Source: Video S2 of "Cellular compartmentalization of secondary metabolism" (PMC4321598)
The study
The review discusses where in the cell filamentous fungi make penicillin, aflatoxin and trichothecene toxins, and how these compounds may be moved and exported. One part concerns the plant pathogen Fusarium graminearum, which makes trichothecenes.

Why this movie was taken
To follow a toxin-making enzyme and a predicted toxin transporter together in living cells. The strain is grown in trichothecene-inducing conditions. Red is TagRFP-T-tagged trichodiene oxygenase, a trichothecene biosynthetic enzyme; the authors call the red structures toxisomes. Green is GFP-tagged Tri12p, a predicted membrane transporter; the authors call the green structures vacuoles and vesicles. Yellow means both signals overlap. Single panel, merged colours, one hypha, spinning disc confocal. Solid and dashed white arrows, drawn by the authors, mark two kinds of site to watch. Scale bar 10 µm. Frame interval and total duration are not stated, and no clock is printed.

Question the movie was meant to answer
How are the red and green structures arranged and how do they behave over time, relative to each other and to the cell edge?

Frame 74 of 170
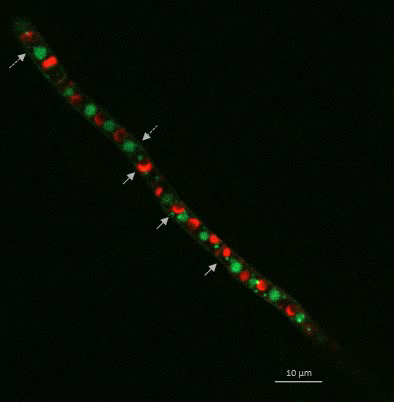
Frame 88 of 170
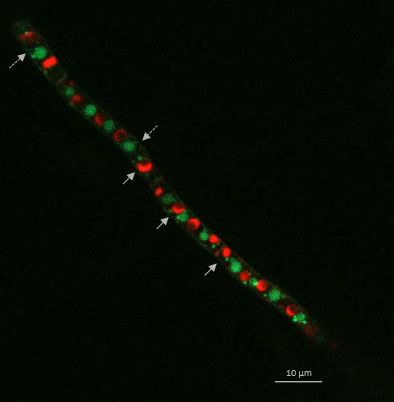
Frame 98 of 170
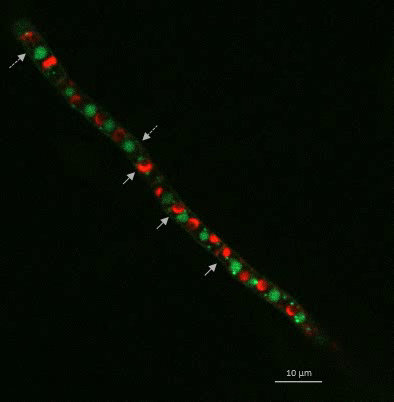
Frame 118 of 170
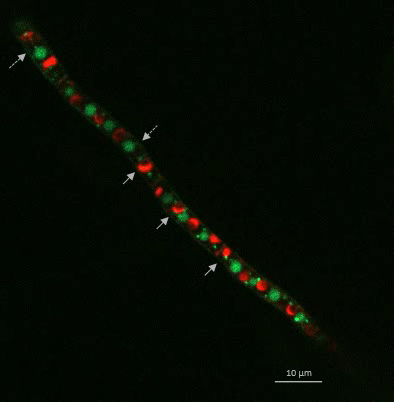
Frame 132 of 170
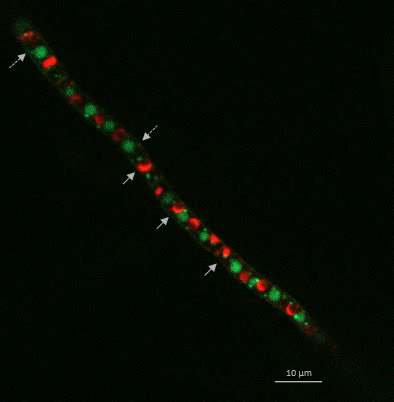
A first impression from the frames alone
Long Tri12p vesicle runs cluster in time across neighbouring cells. Seen: up to about frame 84 the tracked moves are local, apart from one run of about 3 µm at frames 21-27. The longest runs then fall close together: about 8 µm and 4.5 µm between the dashed arrows, about 7 µm beyond the lowest solid arrow, about 3 µm near the far end, and about 3 µm in the middle cell at frames 103-106. After frame 118 long runs are again fewer. Inference: motility may be episodic and coordinated across cells, through a shared signal crossing septal pores, a change in actin state, or a response to accumulated laser exposure. Chance clustering, focus drift that brings the cell-edge plane into view, or uneven frame spacing could give the same pattern.

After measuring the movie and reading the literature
Vesicle runs bunch, but coordination is unproven
In one filament of a toxin-making fungus, 6 of 15 long trips by transporter-carrying vesicles began within one fifth of the movie, in three neighbouring cells, but long trips also occur before and after, and one movie cannot separate coordination from chance.

What cannot be settled comes first. Coordination between cells needs replicate hyphae, timestamps and z-stacks, and the light idea needs a dose control; none exists here. The tests that could be run are weak and partly disagree.

Small green Tri12p vesicles mostly jiggle in place beside vacuoles and red toxisomes, and now and then one makes a directed trip of several micrometres. I hand-checked 15 trips of about 2 µm or more in this single hypha: 4 start in frames 1-83, 6 in frames 84-118 and 5 later. The six in the window are seen in three cells, C2, C3 and C4, the longest 8 µm. C2 and C3 are separated by a clear cross-wall, C3 and C4 by a probable one.

The contrast with the rest of the movie is overstated. A faint vesicle in C1 travels about 6 µm at frames 38-53 and another in C2 about 4 µm at 37-47. Four runs of roughly 2 to 5.4 µm fall at 149-166, again in C2-C4.

Is the bunching more than chance? With all 15 runs, a 35-frame window allowed to slide gives p=0.39 for count and 0.31 for distance. But four of the runs outside the window are dim and fail a path test. Without them 6 of 11 lie inside, and sliding p falls to 0.009-0.064; removing also the dim run inside the window returns it to 0.053-0.16. A strict automatic detector favours 84-118, a loose one does not. Onsets in different cells pair slightly more than expected in every list (p=0.03-0.13). The sliding count test would find 6 of 15 forced runs only 47% of the time, and the pair test 25%. Overall green change is uncorrelated between cells, but it does not reliably register known runs, so that null is set aside.

Artefacts do not explain the runs: no duplicate frames, negligible drift, no step in sharpness at 84, though one cross-wall dims slightly. Frame spacing is unknown.

I favour chance bunching plus missed dim runs, at about 60%, and leave about 10% for loose coordination. The movement itself is already published: the source describes motile, pausing, fusing vesicles, and Menke 2013 (PMC3646755, opened) reports oscillation, latrunculin-sensitive motion and travel along actin cables. Only the between-cell timing would be new, and it is not established. The peroxisome movie cannot test it.

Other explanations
(1) Visibility: about 50% as a contributor, overlapping the best explanation. For: the early C1 and C2 runs and two late C2 runs are dim. Against: with dim runs dropped, bright runs still bunch (6 of 11).
(2) Focus or stage shift near 84: about 7%. Against: drift at most 0.05 px (every 12th frame); vacuole and toxisome sharpness and cell-edge green do not step. For: septum-1 green falls by 3.2 grey levels (frame noise 2.1). A small z-shift is not excluded.
(3) Codec or duplicate frames: about 5%. No duplicates; a 12-frame key-frame rhythm throughout.
(4) Uneven frame spacing: about 5%, untestable without a clock.
(5) Coordination between cells (septal pores, shared actin state): about 10%. For: pair excess above. Against: no C1 run on the list in the window; low power. No direct test of cause.
(6) Accumulated light: about 5%. C2 green change rises late (3.80 to 5.68%), C1 is flat; fluorescence falls slowly. No unilluminated control.
The remainder is undecided.

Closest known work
Nearest, opened: PMC3646755, Menke 2013, where these results were presented. Same kind of strain; motile and at times oscillating Tri12p vesicles, transient toxisome docking, vacuole fusion, reversible latrunculin A block, movement along actin cables and with lariats. Left as new: only the timing of runs between cells, which is not established here. 
PMC4148197 opened: review of fungal early endosomes that pause and reverse; different organelle and microtubule-based. 
PMC2695808 not opened (abstract): septa can open or close with conditions. 
Menke 2012 not found by search, not read.

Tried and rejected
Green-change correlation: set aside as a null, since it fails to see known runs. General trackers: linked noise and slow drift; inverted-contrast control 26 against 50, and 3 against 27 at a higher threshold. Matched filter: ranking of periods flips with threshold. Path null: weak because random paths can ride on static bright vesicles; runs a, c, m, n fail it clearly, and even clear runs give p up to 0.15 or so. Run u dropped as a duplicate of f. Run lengths in the list for the faint C2 runs at 95-116 and 150-158 come from other detections or the kymograph, not the refined path. Power test run: low.

